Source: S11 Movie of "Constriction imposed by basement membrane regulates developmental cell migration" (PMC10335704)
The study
The authors change the levels of components of the basement membrane that encases the Drosophila egg chamber, and ask how this affects the mechanics of the cells inside it and the migration of a cell group, the border cells.

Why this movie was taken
It is a laser ablation test of cortical tension on the basal side of follicle cells, the monolayer that lies directly against the basement membrane, in live stage 9 egg chambers. Cell membranes are marked with Resille-GFP (shown in white on black). Left panel: control (ResilleGFP-tjGal4). Right panel: ResilleGFP-tj>LanB1RNAi, in which the laminin gene LanB1 is knocked down in all follicle cells. In each, a 355 nm pulsed laser is aimed at one bond between two follicle cells; by the methods, filming starts about 3 s before the pulse and continues 10 s after it. One frame every 0.5 s; the printed clock runs from 0.00 to 13.50 s. Scale bars 5 µm. The basal rather than apical side is taken from the caption and file order; the frames do not label it.

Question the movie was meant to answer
How do the vertices of a cut follicle cell bond behave after ablation, and does this differ between control and laminin-depleted egg chambers?

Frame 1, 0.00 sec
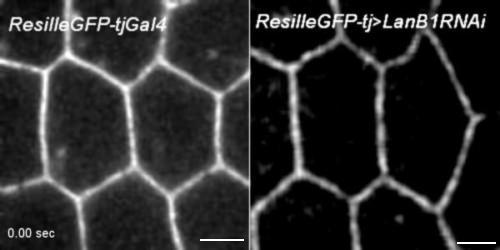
Follicle cells form a one-cell-thick epithelium around the germline, with their basal side against a basement membrane of laminin, collagen IV and other matrix proteins that they secrete themselves. Each bond between two cells carries cortical tension, generated largely by actomyosin, and where three cells meet the pulls balance at a vertex. On the basal side, cells also grip the matrix through receptors such as integrins, so the basement membrane could influence both how hard the cortex pulls and how freely it moves. Cutting one bond removes its pull: its two vertices should then spring apart, at an initial speed reflecting tension relative to local drag. Knocking down LanB1, which encodes the only laminin β chain in the fly, tests whether that tension depends on laminin.

The pulse has not yet come, and both epithelia are intact and at mechanical rest. Resille-GFP outlines continuous membranes meeting at three-way vertices, and most bonds are nearly straight, as expected under tension, though one in the knockdown is curved. The central knockdown bond is longer, about 14 µm against 9 µm in the control, so the knockdown cells may be more spread, but a few cells cannot establish that. Shape alone does not reveal tension; the recoil will.

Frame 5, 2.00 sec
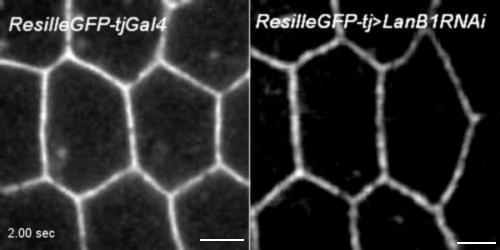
Both epithelia stay in mechanical balance over these two seconds, with no bond yet cut. In control and knockdown alike, every membrane remains continuous and the vertices hold their positions to within the flicker between frames, so the pulls meeting at each vertex still cancel. That stillness is informative as a baseline: follicle cells at this stage are known to have basal actomyosin that contracts and relaxes over minutes, and any such pulse is too slow to displace a vertex noticeably here. A rapid vertex movement after the pulse can therefore be credited to the cut rather than to the cells' own activity.

The laminin-depleted cells also keep their outlines, including the curved bond, so losing laminin has not made this patch visibly unstable on a scale of seconds. It does not show that tension is normal, because balanced forces can be high or low and look the same.

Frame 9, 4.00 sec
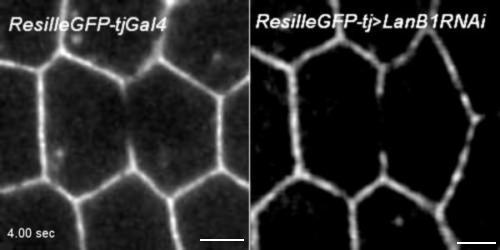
The pulse has broken the balance of forces, and the two epithelia respond differently. Between 3.00 and 3.50 s each central bond loses Resille-GFP along its middle, leaving a membrane stub at each vertex. The control vertices are already apart at 3.50 s, and by 4.00 s they have added 0.8–1.0 µm to a 9 µm bond; the upper vertex moves most, and neighbouring vertices also shift outward. The remaining bonds are evidently still pulling, now without the cut bond's opposing force, and the strain spreads to adjacent cells.

The laminin-depleted vertices have not moved at 3.50 s and are only about 0.25 µm farther apart at 4.00 s, although the gap in their bond is at least as long. This suggests the bond carried less basal tension. Weaker matrix adhesion could be the reason, since integrin adhesion promotes basal Rho1, ROCK and myosin activity in these cells (PMC5399299); yet follicle cells lacking integrin recoiled about twice as fast as controls (PMC7263567), so lower tension does not follow simply from lost adhesion. Greater drag could also slow recoil, and because the pulse can bleach GFP without fully severing the cortex, an incomplete cut remains possible here.

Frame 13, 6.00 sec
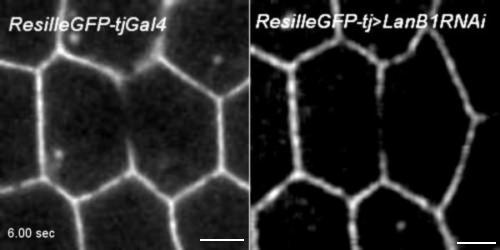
The control epithelium is still relaxing toward a new force balance, more slowly than just after the cut. Its vertices separate by about another 1 µm over these two seconds, to roughly 2 µm in all, again with the upper vertex moving more. That vertex travels sideways as well as outward: the bond on its left has shortened by about 0.4 µm, while the one on its right has kept its length and has grown dim near the vertex since the pulse. Probably the left bond is contracting and drawing the vertex along, and the right one was bleached or damaged too. Slowing recoil is expected when the remaining bonds shorten, losing pull, against viscous drag from cortex and cytoplasm.

The laminin-depleted vertices also separate, by about 0.5 µm, to 0.7–0.8 µm in all. This is slow and steady rather than a fast recoil that decays. The uncut bonds on either side of the cut cells lengthen by about 0.3 µm, so part of it is stretch or drift of the whole patch. The bowed bond beside the upper vertex stays bowed, consistent with low tension, although unequal cell pressures could also curve it.

Meanwhile, the knockdown's Resille-GFP stubs lengthen, and faint patches lie along the original line of the bond, while the control gap persists. Marker probably diffuses into bleached membrane that survived, or the membrane is resealing, so an incomplete cut stays possible; the unlabelled actomyosin cortex can be severed beneath intact membrane.

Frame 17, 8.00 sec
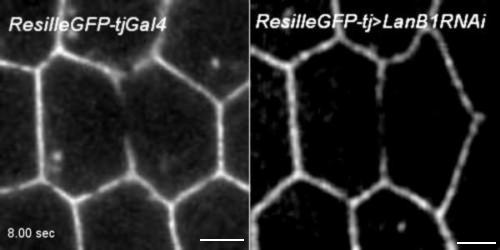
The control vertices keep separating, so the surrounding bonds still pull unopposed five seconds after the cut, but far more slowly than at first. They gain roughly another 0.5 µm, reaching 2.3–2.5 µm, with both vertices contributing. The vertices along the right-hand neighbour move in the same direction as the lower vertex, so some of this may be tissue movement rather than recoil. This slow creep is what a viscoelastic cortex would do as stored tension runs down.

The laminin-depleted vertices part almost as fast as the control's over this interval, by 0.4–0.5 µm, reaching 1.2–1.3 µm. The difference between the two therefore lies mainly in the first few seconds after the cut. In the knockdown the uncut bonds flanking the cut cells have meanwhile lengthened by 0.4 and 0.7 µm, so much of the separation is shared by the patch. Some tension may remain on this bond, released slowly, and its bowed neighbour still does not straighten.

The knockdown's faint Resille-GFP patches come and go along the bond without filling it, so marker recovery has not clearly advanced over these two seconds. Control stubs lengthen somewhat too, so marker spread along surviving membrane is probably not unique to the knockdown.

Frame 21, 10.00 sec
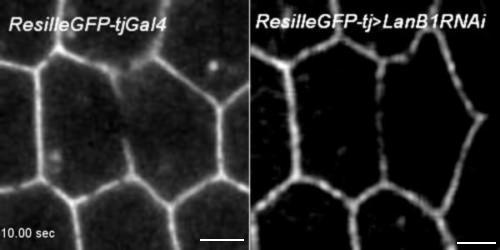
In the laminin-depleted epithelium, Resille-GFP returns along the bond's original line: a thin thread from 8.50 s becomes a beaded, nearly continuous one by 10.00 s. Marker has probably diffused from the stubs, or from deeper lateral membrane, into bleached membrane that survived; rapid resealing is also possible. Incomplete severing therefore remains an alternative to low tension, although a cortex cut beneath intact membrane would look the same. The vertices creep to about 1.5 µm apart beyond the starting length, a tenth of the bond, but the uncut flanking bonds have lengthened by 0.7–0.8 µm, so about half of this is shared by the patch.

The bowed bond beside the upper vertex now bends more sharply as that vertex moves outward toward its far end, so it looks slack. That fits low tension in this bond independently of the cut.

In the control, the gap persists and the vertices part by a further 0.4 µm or so, to about 3 µm, a third of the bond's length. The upper vertex moves most, and the bond on its left has now shortened by about 0.9 µm, so this cortex keeps contracting without reaching a plateau. From about 9.50 s, diffuse Resille-GFP begins to appear inside the right-hand cell beside that vertex. The membrane there is dim, so the vertex's exact position is less certain.

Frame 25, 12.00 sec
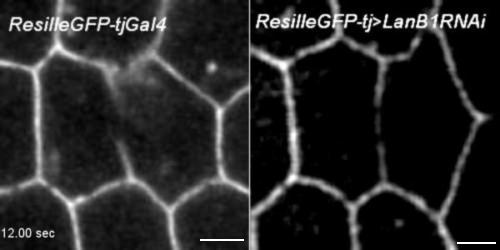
The control epithelium has not settled: its vertices part by another 0.3–0.5 µm, about as fast as over the previous two seconds. The lower vertex moves together with the neighbouring vertices on the right, so part of this is tissue drift or stretching rather than recoil of the bond, but the separation exceeds what the surrounding vertices share. Slow yielding of the cortex and surrounding cells would give such a creep. The lower stub tilts toward the left-hand cell, as a free or weakly held membrane could. The diffuse Resille-GFP inside the right-hand cell beside the upper vertex brightens and spreads into a rounded patch. It may be membrane bulging or tilting through the focal plane, or gathering near the damage; the marker cannot distinguish these.

The laminin-depleted vertices gain about 0.4 µm, but the uncut flanking bonds lengthen by the same amount, so this late movement is stretch or drift of the whole patch and says nothing about tension on the cut bond. Marker persists along the bond, a faint line with gaps that shift between frames, and this recovered membrane bows slightly while the kinked neighbour stays kinked, both compatible with low tension. The comparison still rests on the first seconds after the cut, and incomplete severing remains unresolved.

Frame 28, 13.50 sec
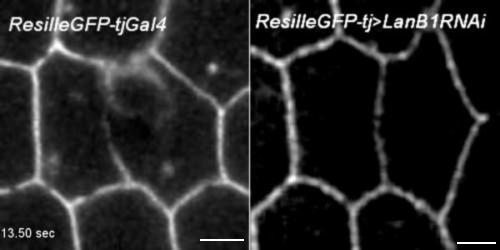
The control bond is now regaining Resille-GFP too. A thin line grows from the lower stub and by 13.50 s almost meets the upper one, bowing into the left-hand cell as membrane under little tension could. Because this bond clearly recoiled, returning marker can coexist with released tension, so the knockdown's earlier return is not by itself evidence of an incomplete cut. Spread through surviving membrane or resealing could explain both.

In the control's right-hand cell, the diffuse marker resolves into a rounded outline about 4–5 µm across, just below the upper vertex, probably a bulging or folding membrane near the damage. The vertices now lie almost 4 µm farther apart than before the cut, but this outline blurs the upper one and the lower one shifts along with its neighbours, so the latest gain is not reliable recoil.

The laminin-depleted bond is nearly continuous and its neighbour remains bent. Its vertices have parted by about 2.2 µm in all, roughly half of it shared by the uncut bonds on either side. Both bonds thus lengthened, the control's faster and, for its size, much farther. This pair therefore favours lower basal tension without laminin, but one cut each cannot exclude incomplete severing or altered drag.

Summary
Follicle cell bonds carry actomyosin tension, balanced at their vertices; basally, cells also grip a laminin-containing matrix. Until 3.00 s, both epithelia hold still. By 3.50 s, each targeted bond loses Resille-GFP along its middle. The control vertices part by 0.8–1.0 µm by 4.00 s, about 2 µm by 6.00 s, 2.3–2.5 µm by 8.00 s and 3 µm by 10.00 s, fast at first and then creeping without a plateau. The laminin-depleted vertices have not moved at 3.50 s, part by about 0.25 µm by 4.00 s, then steadily by 0.7–0.8 µm by 6.00 s, 1.2–1.3 µm by 8.00 s and 2.2 µm by 13.50 s.

In the knockdown, the uncut bonds flanking the cut cells lengthen by about 1.2 µm by the end, so roughly half of its separation is stretch or drift of the patch. Surrounding control vertices also move outward, but account for much less of the separation there. Marker returns along the knockdown line by 10.00 s and along much of the control's by 13.50 s.

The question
The movie answers this partly. After the cut, vertices separate in both epithelia, faster and farther in the control: compare 3.00 with 4.00 s for initial recoil, where the control is three to four times faster, then 8.00 and 10.00 s for its extent. By 10.00 s, the control bond has lengthened by about a third, the knockdown by about a tenth. After the first few seconds the two creep at similar speeds, so the difference lies mainly in the early recoil. This favours lower basal tension without laminin. Why is open: integrin adhesion promotes basal myosin activity in these cells (PMC5399299), yet follicle cells lacking integrin recoil faster than controls (PMC7263567). With one cut each, different bond lengths, tissue drift and no cortical marker, altered drag or incomplete severing remains possible. After 10.00 s, blur makes the control's upper vertex less reliable.

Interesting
1. Resille-GFP returns sooner along the laminin-depleted bond (10.00 s) than the control's (13.50 s). Marker may diffuse through surviving membrane, or membrane may reseal; less separation could speed either. The timing difference is clear here, its cause uncertain. Test with low-power bleaching, a myosin or actin marker, and a dye-entry assay.

2. Diffuse marker appears in the control's right-hand cell beside the upper vertex from about 9.50 s and becomes a rounded outline 4–5 µm across by 13.50 s. It could be a bleb where cortex detached, or a damage-induced fold or bubble. The structure is clear, its identity a guess. Test with fast z-stacks and cortical actin imaging at varied laser power.

3. Uncut bonds change too. At the control's upper vertex, the left bond shortens by about 0.9 µm by 10.00 s while the right one dims near the vertex from the pulse on without shortening. The left bond may be contracting, and the right one may have been damaged, so that the recoil is not purely that of one cut; confidence is moderate. In the knockdown, both flanking bonds lengthen. Test by tracking all vertices against mock-ablated controls, with matrix landmarks and myosin imaging.

